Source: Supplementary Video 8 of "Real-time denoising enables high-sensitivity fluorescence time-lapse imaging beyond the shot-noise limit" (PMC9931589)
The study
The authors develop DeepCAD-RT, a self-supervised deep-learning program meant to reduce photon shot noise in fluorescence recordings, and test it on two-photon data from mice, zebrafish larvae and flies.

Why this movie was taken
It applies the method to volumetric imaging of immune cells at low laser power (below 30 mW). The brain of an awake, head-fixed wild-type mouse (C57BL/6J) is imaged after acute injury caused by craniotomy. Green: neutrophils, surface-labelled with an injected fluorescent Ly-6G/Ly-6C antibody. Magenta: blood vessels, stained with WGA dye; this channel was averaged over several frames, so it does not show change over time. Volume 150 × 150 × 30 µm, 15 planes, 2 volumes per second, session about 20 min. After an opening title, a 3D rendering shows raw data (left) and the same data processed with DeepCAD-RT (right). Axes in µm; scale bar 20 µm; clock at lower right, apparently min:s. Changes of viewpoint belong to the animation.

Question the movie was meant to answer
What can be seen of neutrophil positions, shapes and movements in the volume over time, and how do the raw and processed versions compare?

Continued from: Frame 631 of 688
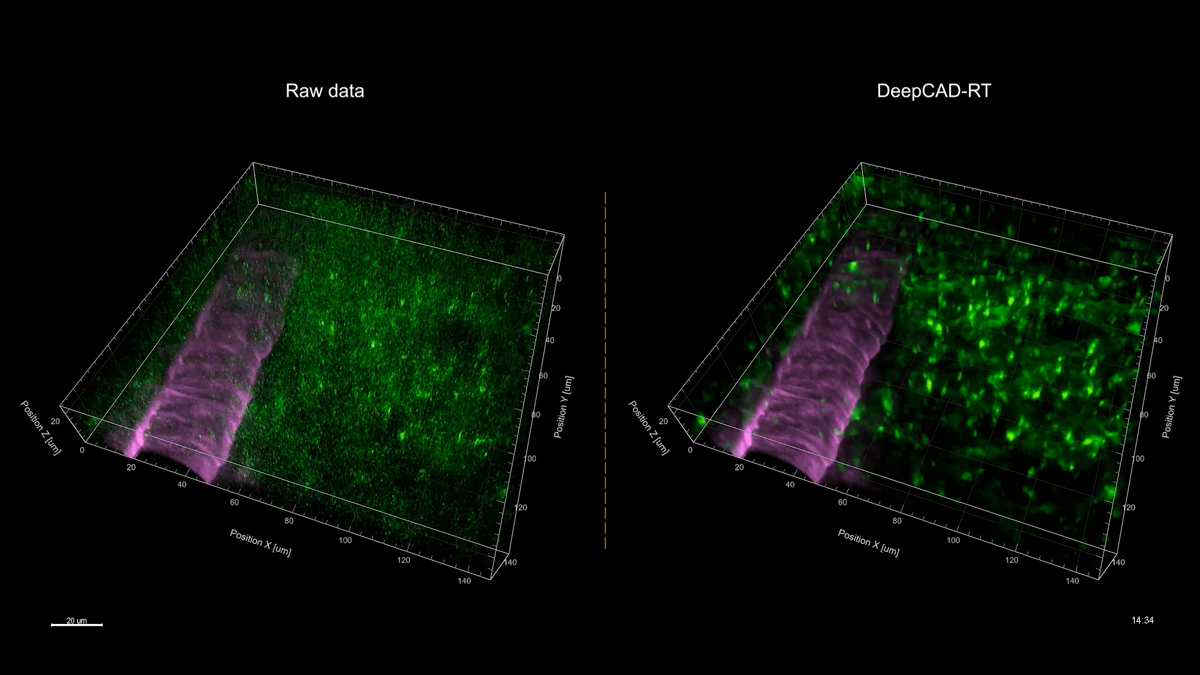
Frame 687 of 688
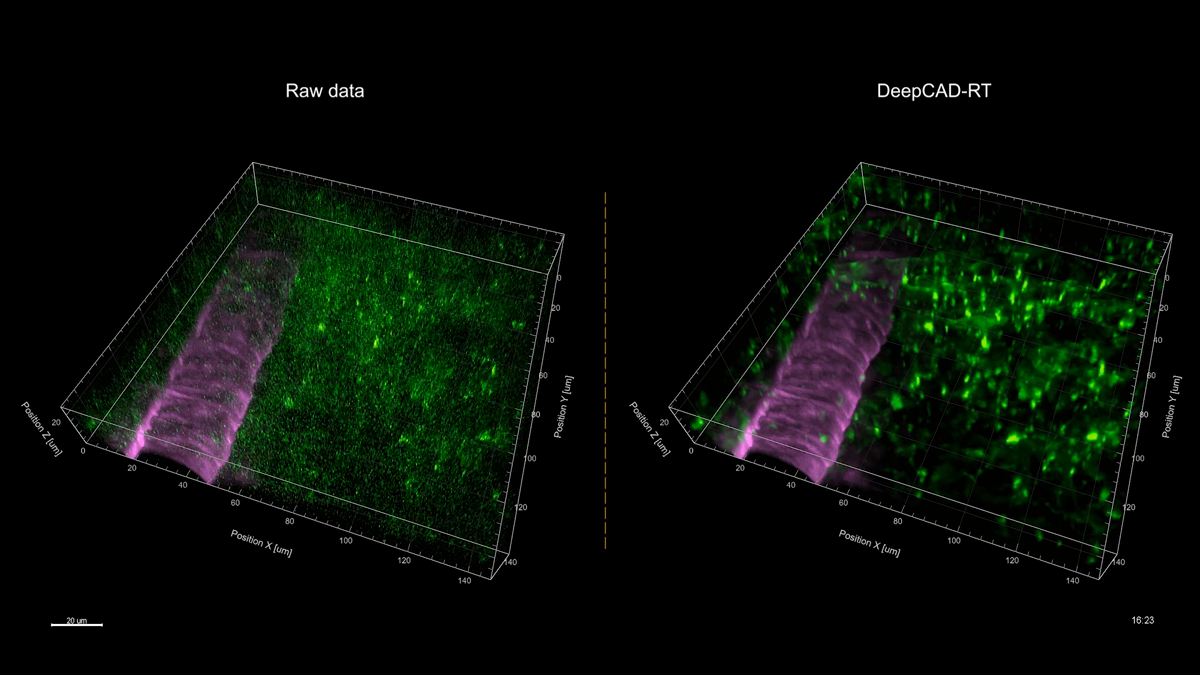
Most labelled cells now hold their places, and this interval ends without clear crawling. The slow migrator draws back from a streak into one compact, bright body by about 15:05 and stays within about 3 µm through 16:23, so it changes shape without travelling. The averaged raw data show the rounding too, which makes a cell spreading and retracting in place the simplest reading. Two central Ly-6G/Ly-6C bodies also brighten in place; they could be adherent neutrophils or resident macrophages.

At the vessel's faint end, a body lying along the inner edge becomes bright from about 15:10 to 16:04, in the raw data too, and is smaller but still present at 16:23. It shifts by no more than about 3 µm. It could be a perivascular neutrophil, but it does not visibly cross the wall.

Over the session, a few bodies migrate and most stay put, while the dimmer label fades steadily for a reason the movie does not identify. Denoising makes shapes and paths easier to follow, but neither version establishes cell identity or entry from this vessel.

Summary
After brain injury, neutrophils typically leave venules and crawl through tissue by extending an actin-rich front and retracting the rear. Surface Ly-6G/Ly-6C antibody should outline them, though it can also label some monocytes. Here the label lies mostly in tissue beside a 30–40 µm wide vessel, whose imaged lumen looks nearly empty at 0:01. Stepping through depth (about 0:15–0:48) shows a honeycomb of 5–8 µm rims extending past the vessel; compact bright bodies lie nearer the lumen's depth. From about 2:00, with the view nearly steady, one body near the vessel lengthens to about 10 µm, then shortens by 3:20. Another travels about 8 µm from 3:20 to 6:09, then slows, lingers, and around 14:07–15:05 flattens and rounds up in place. A smaller body creeps from about 9:00, covers about 20 µm from 10:20 to 11:22, stops, and is lost by 12:40. About two thirds of the bodies that could be followed for a minute or more moved less than 3 µm. The dimmer label fades steadily, the mean raw signal falling by more than a third, while the brightest bodies stay bright. No crossing of the vessel wall is visible.

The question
Partly answered. The processed volume shows where labelled cells or membranes lie (frames 153 and 201), shows shape changes (around frames 287 and 631), and lets a few bodies be followed (frames 287–373 and 459–545). To the eye, the raw data show only the vessel, the unlabelled gap and the brightest bodies. Smoothed or averaged over time, they share the honeycomb's fine pattern, the slow and fast paths and the main shape changes, so denoising did not invent these, although both versions come from the same photons. The label pattern as a whole shifts only about 3–4 µm sideways over the session and not along the migrators' paths; depth drift cannot be excluded, because the averaged WGA vessel cannot report it. The movie does not establish neutrophil identity or exit from this vessel.

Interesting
First, touching rims form a honeycomb around dark centres (frame 201). In the paper's other recordings of mouse brain neutrophils, cells are also rims with small bright spots, and a recording with ten times the photons shows the same, so packed neutrophils outside the vessel are plausible. Antibody between unlabelled cells, such as meningeal cells, is not excluded. Neutrophils may gather in the leptomeninges after leaving pial vessels (PMC6513908). I am confident of the pattern, less of its identity. A neutrophil reporter mouse and an isotype-control antibody would test it.

Second, motility differs: one body reaches roughly 20 µm per minute, another about 3, and most stay put. This could reflect free, confined and adherent neutrophils, or resident macrophages among them. I am fairly confident of the difference, less of its cause. Depth-corrected tracking with separate neutrophil, monocyte and macrophage reporters would test it.

Third, the fading of the dimmer label could be photobleaching, antibody loss or uptake, cells dispersing, or tissue sinking out of the volume. The movie cannot choose; a reporter signal recorded beside the antibody would.

Fourth, crosswise WGA bands curve with the vessel wall. They could mark encircling mural cells, suggesting an arteriole and therefore entry of the cells elsewhere. My confidence is low, since wall folds or motion could contribute. Smooth-muscle actin labelling and flow direction would identify the vessel.

